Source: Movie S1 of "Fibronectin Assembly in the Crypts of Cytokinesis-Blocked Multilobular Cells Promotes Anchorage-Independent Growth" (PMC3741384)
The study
The authors ask how growth without attachment to a surface is regulated in cultured cells. They keep cells in suspension, or let them re-attach, and follow the cell cycle and cell division by flow cytometry, staining and time-lapse microscopy.

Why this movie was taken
It follows individual cells held in suspension after selection for mitosis. The cells are GD25, a mouse fibroblast-like line immortalized with SV40 large T antigen and derived from integrin β1 knockout embryonic stem cells; it has little tendency to clump. Cells were collected by mitotic shake-off ("M-cells"); about half of such a preparation is in G2/M. Suspension cultures were kept in dishes coated to prevent attachment. Recording was on an inverted microscope with CO2 and temperature control. The image is a single greyscale panel; no fluorescent marker is mentioned, and the exact contrast method is not stated for this movie. One frame every 3 min, about 9 h in total. No printed clock or scale bar; unattached cells may drift in or out of view.

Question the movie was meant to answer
What happens to division in cells selected for mitosis when they have no surface to attach to?

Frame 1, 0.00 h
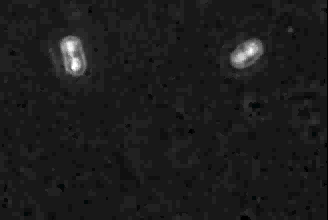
The cells here are GD25 fibroblasts, which lack integrin β1 and carry SV40 large T antigen. T antigen disables p53 and Rb, so loss of adhesion should only weakly restrain their entry into the cycle, and any adhesion-dependent step may lie in division itself. In an attached fibroblast, the cell rounds up for mitosis and the spindle separates the chromosomes. A RhoA-driven actomyosin ring then pinches the cortex, and ESCRT machinery cuts the remaining bridge. In other adherent cells, daughters respread and crawl apart, and this traction helps stretch and break the bridge. The coated dish removes that help, so the movie tests whether cortical contraction and abscission can finish without it.

Two separate units float unattached, with smooth outlines and no spread lamellae. Each is elongated and holds two bright bodies along its long axis, inside what looks like one continuous envelope. This fits a cell caught in late mitosis, in anaphase or telophase, before or early in furrowing, as expected after shake-off. However, with no DNA or membrane marker, the bright bodies could be chromatin masses or just light focused by two rounded halves, and a closely apposed daughter pair is also possible. The coming frames should show whether a furrow deepens, holds or regresses.

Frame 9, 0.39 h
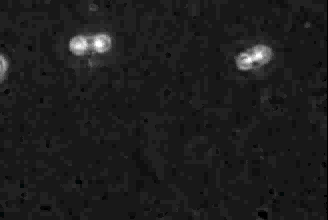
Both units appear to be carrying out furrowing without a surface, though neither has come apart. The left unit kept a smooth, rod-like outline until about 0.15 h. Its middle then narrowed, and by 0.39 h two rounded lobes are joined by a waist. The right unit first bent into a bean with an indentation on one side, and now shows two unequal lobes with a notch between them. Furrow ingression in other mammalian cells also takes roughly 10–20 minutes, so an actomyosin ring is probably tightening here. The one-sided indentation could be an asymmetric furrow.

Both units also turn as they float, probably passively, so some of the waist may be an existing constriction coming into profile. Even so, two units becoming bilobed together favours real constriction and makes the daughter-pair alternative less likely. Each bright body now sits centrally in a rounded lobe, so light focusing remains as plausible as chromatin. Whether the waist is still open cytoplasm or already a thin bridge cannot be resolved.

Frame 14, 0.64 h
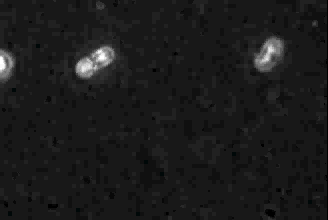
The left cell has held its furrow but not progressed to separation. Its two rounded lobes stay joined by a waist for about 15 minutes, and their spacing barely changes. At 0.64 h the waist looks shallower as the cell turns, so a tilted view or slight relaxation are both possible, and one frame cannot decide. A pause here is not yet failure: in other mammalian cells the midbody bridge often persists for an hour or more before ESCRT-mediated cutting. Without traction, probably only cortical tension shapes the lobes.

The right cell loses its clear bilobed outline, becoming rod-like, then a compact oval, and by 0.64 h a bean with a shallow side indentation. Tumbling could hide a notch, but a weak, one-sided or regressing furrow would look similar. My earlier argument that both units were constricting together was therefore too strong; only the left supports it well.

A third, rounded cell, at the edge of view since about 0.25 h, now shows more of its outline, with no furrow visible in the part seen.

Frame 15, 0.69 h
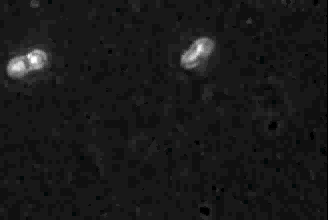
Neither cell moves measurably closer to separating in these three minutes. The left cell still holds two rounded lobes at about the same spacing, and the constriction between them is again clear, deeper on one flank. The shallower waist at 0.64 h was therefore more likely a tilted view than furrow relaxation. The cortex is probably keeping the division plane narrowed, but an actively tightened ring cannot be told from a stabilised bridge here.

The right cell remains a single elongated body with a shallow indentation and no deep waist. Its bright material now forms a streak along the long axis, which could come from tumbling or refocused light, so it does not show that chromatin has rejoined or that the furrow has failed.

Both cells and the background specks shifted together, so this is movement of the field rather than migration. It also explains the third cell's disappearance, which says nothing about its fate.

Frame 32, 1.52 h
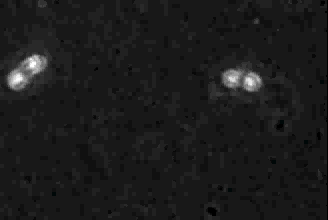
The right cell now pinches into two distinct round lobes, while neither cell releases separate daughters. Its lobes become distinct by 0.84 h and a deep waist is clear by 1.23 h. A broader connection appears at 1.38 h, then at 1.43–1.52 h a dark cleft crosses the whole waist between two nearly separate-looking halves. The cleft makes lasting furrow regression unlikely, and the brief broad view is probably a tumbling cell showing another profile. The lobes swing round as one unit, so they are still coupled, by a thin bridge, residual cytoplasm or surface contact.

Both cells also lengthen along the division axis, by roughly 5–10% in this interval, without becoming clearly narrower. Spindle elongation followed by rounding of the two halves would do this, although a flatter orientation could add to it.

The left cell stays bilobed, more than an hour after its waist first appeared, and in most views both flanks are indented, so its ring has probably acted around much of the circumference. In human fibroblasts held in suspension, the furrow narrows to about 5 µm within an hour and then stops, short of the 1–2 µm reached by attached cells (PMC5058720). A narrowed but uncut link would fit here. Without traction, cortical contraction can apparently shape two halves but has not yet parted them.

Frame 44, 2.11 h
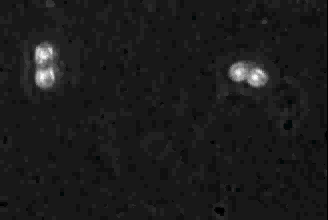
Neither cell completes division in these 35 minutes. Both remain coupled pairs of rounded lobes whose spacing hardly changes while they swing around as units.

The left cell looks more rod-like in some views, such as at 1.52 and 2.02 h, but shows a notch deep on one flank at 1.62 h and a clear waist at 2.11 h. The right cell alternates between a full cleft with a dark line across the waist, at 1.82 and 1.97 h, and a bean with one smoother flank, ending as the latter. In both cells, about three quarters of the views show an indentation on both flanks, usually of unequal depth. The furrow has therefore probably gone round most of the circumference. A pair that bends and rolls about a small or off-centre link could give the changing profiles without the furrow slackening and retightening.

About two hours in, the cortex holds a division shape without parting the halves. A bridge awaiting abscission, an incompletely closed furrow or, less likely, daughters that merely adhere would all look like this.

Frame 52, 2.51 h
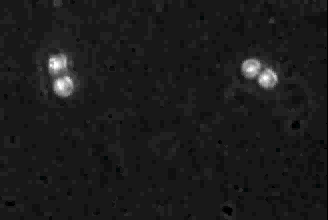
Neither cell separates its halves in these 24 minutes. Each pair keeps its lobe spacing and swings as a unit, so some coupling still holds.

The right cell flips between two rounded lobes and a bean with one arched flank, ending with a cleft on both sides. The left cell looks almost rod-like at 2.31 h, then becomes two rounded halves with deep clefts on both flanks at 2.36 h, and again at 2.46–2.51 h. In those views only dim material joins the halves, so the link seen from that side is much narrower than a lobe. At 2.41 h, between them, a strip shows along one flank. Flips this fast, with little foreshortening, suggest that each pair rolls or bends about a small or off-centre link. A broad cytoplasmic connection is harder to reconcile with the double clefts, although one lying along the line of sight could be hidden. The double-clefted final views are not evidence of progress, because similar views were seen earlier.

Detached fibroblasts elsewhere can show cortical contractility oscillations over minutes. These remain possible here, but the lobes show no obvious trade in size. Nothing here reports actomyosin directly.

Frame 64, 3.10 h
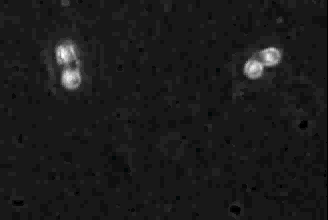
Neither cell parts its halves in these 35 minutes, but the left cell now shows more of how they are joined. From 2.56 h, in most views, a strip runs along one flank while a darker cleft lies between the lobes and the other flank is more deeply notched. The same flank stays the shallower one while the cell keeps a similar orientation. By 3.10 h the lobes look slightly farther apart, with a dim, narrow strip on that flank. This supports a link that lies off-centre, either an eccentric bridge or a furrow that closed unevenly. The extra spacing appears only in the last frame and is small, so a change in tilt could produce it.

The right cell swings back and forth, tens of degrees in minutes, yet its lobes stay paired. At 2.90–3.10 h it is cleft on both flanks, often with a dark line across the whole waist, so in these views little material joins its halves. Such turning is probably passive and does not pull the halves apart. More than 2.5 h after the left waist formed, abscission probably remains incomplete, though a cut between daughters that still touch cannot be excluded.

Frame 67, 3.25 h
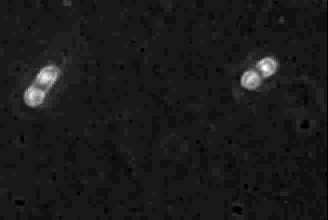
The left cell again shows material joining its halves over some width. Its link first widens into a dim arc along one flank at 3.15 h. By 3.20 h material borders the dark cleft on both sides, and by 3.25 h the cell is a compact rod with one nearly straight, unbroken flank. Lobe spacing does not keep growing, so the slight parting at 3.10 h was probably a change in view. A very thin bridge explains these views less well than a wider, off-centre connection, although overlapping daughters could blur into a similar outline.

One half of this cell also changes from a streaked, uneven outline to an angular one and then a smooth one within nine minutes. The angular corner at 3.20 h meets a faint strand that hangs from a stationary speck. By 3.25 h the cell has moved off and the strand is still there. The corner is therefore probably overlap with material on the dish rather than a cortical bulge. The cell's shift across a nearly still background is probably passive drift.

The right cell stays a coupled pair at constant spacing; its clearer notches on both sides are a view seen before, not evidence of abscission.

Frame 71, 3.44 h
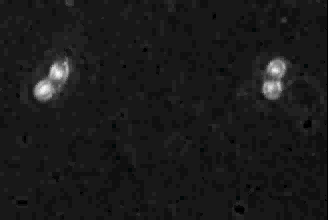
Neither cell completes division in these 11 minutes, and the left cell's apparent projection is probably not a cell process. Its outer half seems to carry a point at the far end at 3.30 h and again at 3.39–3.44 h. The point lies on the same faint strand beside a stationary speck that stood clear of the cell at 3.25 h, and does so again at 3.34 h as the cell swings away. The strand keeps its place whether or not the cell touches it. Material on the dish therefore explains the point better than a bleb or retraction fibre, although a weak, temporary attachment to it is possible. By 3.44 h a curved ridge also runs along that flank and does belong to the cell, perhaps as a membrane fold or the edge of the connection between the halves. The other half stays round and smooth.

The halves remain coupled: clefts on both sides at 3.30 h give way to a dim flank connection from 3.34 h onward. The right cell makes the same switch in reverse, from a bean at 3.34 h to two deeply cleft lobes at 3.44 h, without its lobes moving apart. Both still fit rolling, coupled pairs that have not separated.

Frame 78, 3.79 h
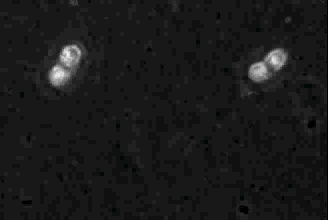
Both cells remain coupled pairs without completing division. The left cell swings off the stationary strand by 3.49 h and leaves it in place, so the point at its outer end was most likely that strand and not a retracting process. Freed from it, the outer half is smoothly round. At 3.49–3.54 h the left cell shows two round halves with deep clefts on both flanks, and so does the right cell at 3.54 h. The furrow therefore looks narrow on both sides from this angle in each.

In the left cell a bright crescent follows, then a dim cap at the far end at 3.69 h, and by 3.79 h an almost ring-like rim. A bleb expanding and being drawn back by actomyosin could look like this, but a rolling cell with a fixed surface fold or a lobe slightly out of focus is simpler. At 3.74 h, material borders the left cell's dark cleft on both flanks, so a wider connection comes back into view minutes after the deep clefts.

The right cell reverses its swing and alternates between rod and cleft profiles. Its lobes stay paired throughout, so passive turning still does not part them, and the 3.79 h waist is not progress.

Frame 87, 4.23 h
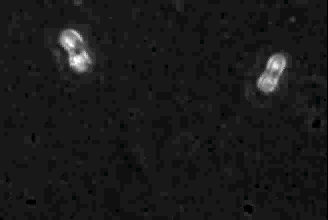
Both cells remain undivided after more than four hours, and the left one again shows a link along one flank. By 3.93 h its lobes look farther apart with dim material between them, but the spacing shrinks again by 4.13 h. The parting is reversible, so it reflects tilt or a brief elastic stretch, not abscission. At 3.98 h both flanks are cleft, and at 4.03 h the rim of the outer half runs on as an arc along one flank to the other half. An off-centre connection or a fold of membrane would produce this, though overlap could mimic it.

The other half, smooth until now, bulges slightly at 4.13 h and has an uneven edge at 4.23 h. Small blebs are possible in both halves, as is rolling.

The right cell cycles through cleft, rod and cleft. At 4.13 h a full cleft separates two round halves, one of them uniformly grey and so probably at a different height. At 4.23 h only a shallow waist shows, with material along both flanks. Such views come within minutes of each other, so neither alone measures the width of the link.

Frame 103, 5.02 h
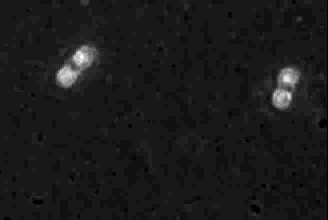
Neither cell completes division in these 47 minutes, but both coupled pairs lengthen, by roughly 5–10%, with little change in width. Their projected areas also rise slightly. This fits two halves that grow and round up while still joined, as expected if they have passed into interphase. Human fibroblasts with SV40 large T do go on through another cycle in suspension without finishing cytokinesis (PMC6702736). A flatter orientation could add to the lengthening.

In the left cell, the arc on the outer half extends as a strip along one flank to the other half at 4.48 and 4.62 h. A link also shows at 4.77–4.87 h, but at 4.92–4.97 h both flanks are cleft. This recurring strip suits an off-centre connection or a lasting surface fold better than repeated short-lived blebs. The other half is smooth again.

The right cell tapers to a narrow neck at 4.48 h, then becomes a bean with one unbroken flank by 4.87 h. The narrowing is therefore not committed abscission; rolling or a flexible link could explain it. The clefts at 5.02 h are familiar profiles, not progress.

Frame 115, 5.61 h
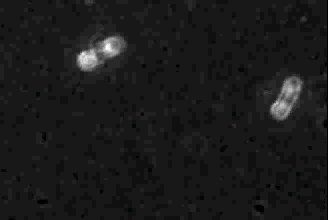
The right cell now looks like one undivided body, the first lasting loss of the clefts it has shown since about 1.4 h. Its clefts at 5.02–5.11 h become shallow by 5.21 h. From 5.26 h a nearly continuous rim runs along both flanks, and at its waist the cell stays almost 90% as wide as its lobes to 5.61 h. Earlier rod-like views alternated with deep clefts within minutes, but this one lasts about 20 minutes despite some turning. The furrow may be widening, which would mean partial regression. The two lobes may instead have flattened against each other: in the same study's second movie, GD25 lobes in a viscous medium lose their clefts through close contact. In other suspended fibroblasts, septin usually keeps the link from regressing for a day or more (PMC6702736), so regression should not be assumed. Nuclei are not resolved.

The left cell keeps two lobes and differs from the right. At 5.11–5.26 h its round halves are deeply cleft on both flanks. At 5.31 h strands on both flanks enclose a dark gap, and dim links remain at 5.61 h, where the lobes look slightly farther apart. Similar spacing has reversed before, so this is not abscission.

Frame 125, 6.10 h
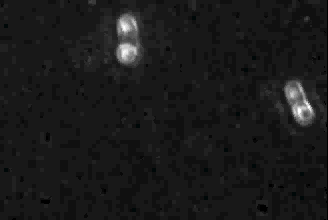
The left cell's two lobes move farther apart yet stay joined by a wide, dim neck, while the right cell remains a single rod-like body. In the left cell, the strip along one flank at 5.70 h becomes, by 5.80–6.00 h, two roughly parallel walls running from the elongated half to the round one. The neck is about two thirds as wide as a lobe, so both flanks still show a waist. A wide cytoplasmic link with a dim interior would look like this, and it makes a thin bridge less likely. A sleeve of membrane or matrix held between the lobes is also possible. The whole pair reaches its greatest length so far at about 5.9 h, then looks shorter again by 6.10 h, so the lobes are not parting.

The right cell keeps a nearly continuous rim while it bends into a bean and straightens again. Only a shallow waist returns at 6.00–6.10 h, not the earlier deep clefts. Either its furrow has partly widened or its lobes are pressed closely together. Without a membrane or actomyosin marker, overlapping daughters remain possible.

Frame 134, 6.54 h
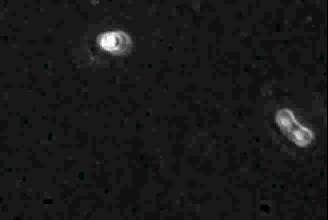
The left cell abruptly becomes compact, but this is more likely the cell tipping than its two halves fusing. Until 6.39 h two walls run between its lobes, supporting a broad, dim neck. By 6.49 h one outline encloses a shorter body with a shallow waist, and by 6.54 h it is an oval with a bright end and nested arcs. It shortens by about a third in roughly nine minutes, yet hardly widens. A cell that pulled its halves together at constant volume should become clearly fatter, whereas one turning end-on would overlap its lobes like this. Late furrow regression is still possible, and a return to two lobes would argue against it.

The right cell bends and straightens but keeps a nearly continuous rim around both halves and a constant length. The indentation at 6.54 h leaves a wide neck. Deep clefts have now been absent for over an hour, so the change in the right cell is lasting. A partly widened furrow or lobes pressed flat against each other would both fit, and its bilobed shape suggests that the division plane still resists. Neither cell shows abscission.

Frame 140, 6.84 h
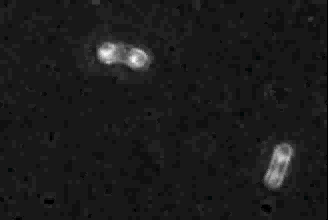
The left cell's two halves have not fused: the cell tipped end-on and came back, still joined. Its outline shrinks to a single disc with concentric rings at 6.64 h, no wider than one lobe, then shows overlapping lobes at 6.69 h and a full two-lobed profile from 6.74 h. A cell that had pulled its halves together would be fatter than this and would not re-form both lobes within minutes, so the late regression I left open at 6.54 h is now unlikely here. The halves tumble as one unit, and a wide, dim neck, a little over half a lobe across, again spans them at 6.79–6.84 h. This favours a furrow that stopped short with cytoplasm still continuous, though closely adhering daughters could also turn together.

The right cell swings, bends and shows a notch near one end at 6.79 h, but by 6.84 h it is a straight rod with nearly parallel flanks. Whether its ring has slackened or its lobes are flattened together cannot be told from the outline, and rolling may hide a shallow furrow. Nearly seven hours in, neither cell has visibly released daughters.

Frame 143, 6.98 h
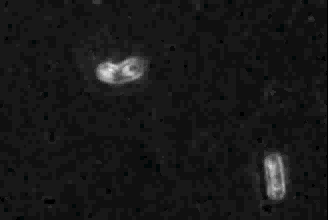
The left cell begins to tip again, and its halves still turn as one body. The dim, wide neck seen to 6.89 h shortens as the cell swings. By 6.98 h one smooth rim runs along a whole flank and around both lobes, with a notch on the other flank only. The lobes sit closer together, but after the recent end-on tumble, tilt explains this better than fusion. The unbroken flank fits an off-centre link, but in a tilted pair the lobes overlap, so this view alone does not show shared cytoplasm.

The right cell bends slightly and shows a faint waist at 6.93 h, then straightens into a rod with parallel flanks at unchanged length. Deep clefts have now been absent for more than 1.5 hours. A free cell governed only by cortical tension should round up, so its persistent length argues against a furrow that has fully regressed. Two halves kept apart by a residual waist, or lobes pressed together, could keep it long; internal microtubules might also hold it, though none of these is visible here. Neither cell moves toward abscission.

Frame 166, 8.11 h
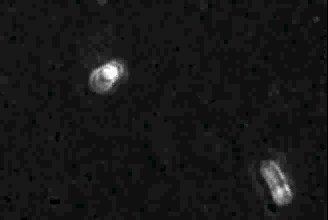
Neither cell releases daughters in this hour, but the left cell's link now looks narrower than I had inferred. At 7.18–7.33 h a strip still joins its lobes along one flank. At 7.38–7.48 h its two round lobes meet at deep clefts on both sides, and only dim material joins them. The broad neck I favoured is therefore less secure: an eccentric bridge or adhering daughters fit these views better, although a one-sided connection facing along the line of sight would also be hidden. From 7.72 h the cell tips and the lobes overlap. Two lobes reopen briefly at 8.02–8.07 h, before it is a compact oval again at 8.11 h. It shortens while hardly widening, and the quick reopening confirms that this is tipping rather than fusion.

The right cell stays a rod or bean at constant length, with only shallow indentations and a slightly clearer waist at about 7.97–8.07 h. Deep clefts do not return. Its division plane nevertheless remains faintly marked more than eight hours after the recording began, so a widened furrow has not been fully erased, or the lobes remain distinct but pressed together.

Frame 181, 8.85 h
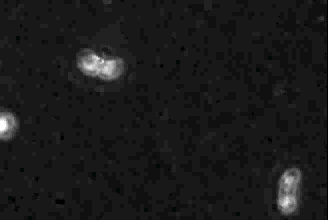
Nearly nine hours in, neither cell has visibly released daughters, far beyond the hour or few that abscission usually takes in attached mammalian cells. The left cell shows two lobes again by 8.16–8.21 h, deeply cleft, so its compact shape at 8.11 h was tipping rather than fusion. It then tips a further time, shrinking to a bright oval at 8.51–8.56 h and reopening. The continuous rim around both halves at 8.61 h belongs to this tilted stage and says little about the link. By 8.85 h the cell lies flatter, with a notch in one flank while the other stays mostly joined. This could be an off-centre connection, although adhering daughters could overlap this way.

The right cell swings widely and back between 8.46 and 8.75 h, yet keeps its length, shallow waist and nearly continuous rim. At 8.46 h one end is a bright ring and the other grey, so its lobes probably lie at different heights. Its halves neither separate nor merge into a round cell. Without traction, ring contraction apparently begins but separation does not follow; binucleation is possible but unresolved.

A third rounded cell drifts into partial view from about 8.56 h, too incomplete to stage.

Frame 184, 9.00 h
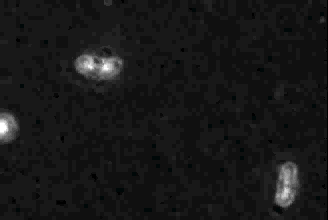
Both cells end the recording as coupled, undivided pairs. In the left cell, the two halves swing together by tens of degrees and back within nine minutes without parting. At 8.95 h a bright strand joins their inner bright spots, inside dimmer flanks. By 9.00 h it is less distinct, a small dark gap lies beside the notched flank, and the opposite flank is only shallowly indented. The strand could be a central bridge, but its short life suits refocused light in a rolling cell. The views cannot separate an off-centre cytoplasmic link from daughters that touch.

The right cell stays a rod with nearly parallel flanks and a faint waist, so its halves neither part nor round up into one body.

In these two cells, detachment leaves enough cortical contractility to shape a furrow, but visible separation fails for about 8.5 hours. Both pairs end as larger outlines in side view than they began, which suggests that the joined halves kept growing. Lost traction, or a missing adhesion signal to the ring or abscission machinery, could explain the failure. In other suspended fibroblasts, ALIX and ESCRT-III fail to reach the midbody without integrin signals (PMC5058720). The movie has no attached control, so it cannot distinguish them, nor show binucleation.

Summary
GD25 cells lack integrin β1, and SV40 T antigen largely removes their cell-cycle restraint, so the movie mainly tests whether division can finish without attachment. Normally an actomyosin ring furrows the cell, then ESCRT machinery cuts the bridge, and in other adherent cells traction helps. Two floating cells start elongated with one continuous envelope (0.00 h), consistent with late mitosis. The left gains a waist by 0.39 h; the right shows distinct lobes by 0.84 h and a cleft across its whole waist by about 1.5 h. Until about 5 h both tumble as coupled pairs, indented on both flanks in roughly three quarters of views, usually unequally. Over the first 5–6 h both also lengthen by a quarter to a third at nearly constant width, probably from early spindle elongation and then growth of the joined halves. From about 5.2 h the right cell keeps its length but loses its deep clefts and looks rod- or bean-like. The left cell shows a wide, dim neck at 5.8–6.8 h, then deep clefts at about 7.4 h. It tips end-on or nearly so around 6.6, 7.9 and 8.5 h and re-forms two lobes each time, so it had not fused. At 9.00 h neither has visibly separated or spread.

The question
In these two cells, division shapes two halves without a surface, but visible separation does not follow within nine hours. The bilobed forms at 1.48 and 2.46 h show constriction; the still-coupled pair and rod at 9.00 h show the failure. The movie answers partly. It shows no daughters moving apart, but cannot distinguish an open furrow, an uncut bridge or daughters that finished abscission and stayed stuck, although low clumping and shared tumbling disfavour the last. Related work favours a late block: other fibroblasts in suspension ingress the furrow but fail to recruit ALIX and ESCRT-III to the midbody (PMC5058720). Fibroblasts with SV40 large T stay bilobed and later divide their nuclei again (PMC6702736). This movie cannot show binucleation or rule out later completion. With two cells and no attached control, it neither gives a failure rate nor proves that detachment is the cause.

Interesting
1. The pairs grow longer while still joined (left from 0.00 to about 5.9 h, right to about 5.5 h). The halves may enter the next interphase and grow without finishing cytokinesis. Confidence is good for the lengthening, moderate for growth, because orientation also changes projected size. Test: volume measurement with cell-cycle reporters in suspended pairs.

2. The right cell loses its deep clefts after about 5.2 h yet stays elongated to 9.00 h rather than rounding up. Its furrow may partly regress, or its lobes may flatten against each other, as the same study describes in a viscous medium. Septin usually keeps such links from regressing in other suspended fibroblasts (PMC6702736). Confidence is good for the shape, low for the cause. Test: membrane and septin reporters, with photobleaching or dye transfer to test cytoplasmic continuity.

3. The left cell's link changes appearance: a strip on one flank (2.56–3.10 h), a neck about two thirds of a lobe wide (5.80–6.40 h), then only dim material between deep clefts (7.38–7.48 h). The link may be off-centre, flexible or stretched, or the neck may be membrane or matrix between the lobes. Confidence is low to moderate, because rolling and overlap mimic this. Test: three-dimensional imaging of membrane, myosin II and anillin, in attached and suspended cells.

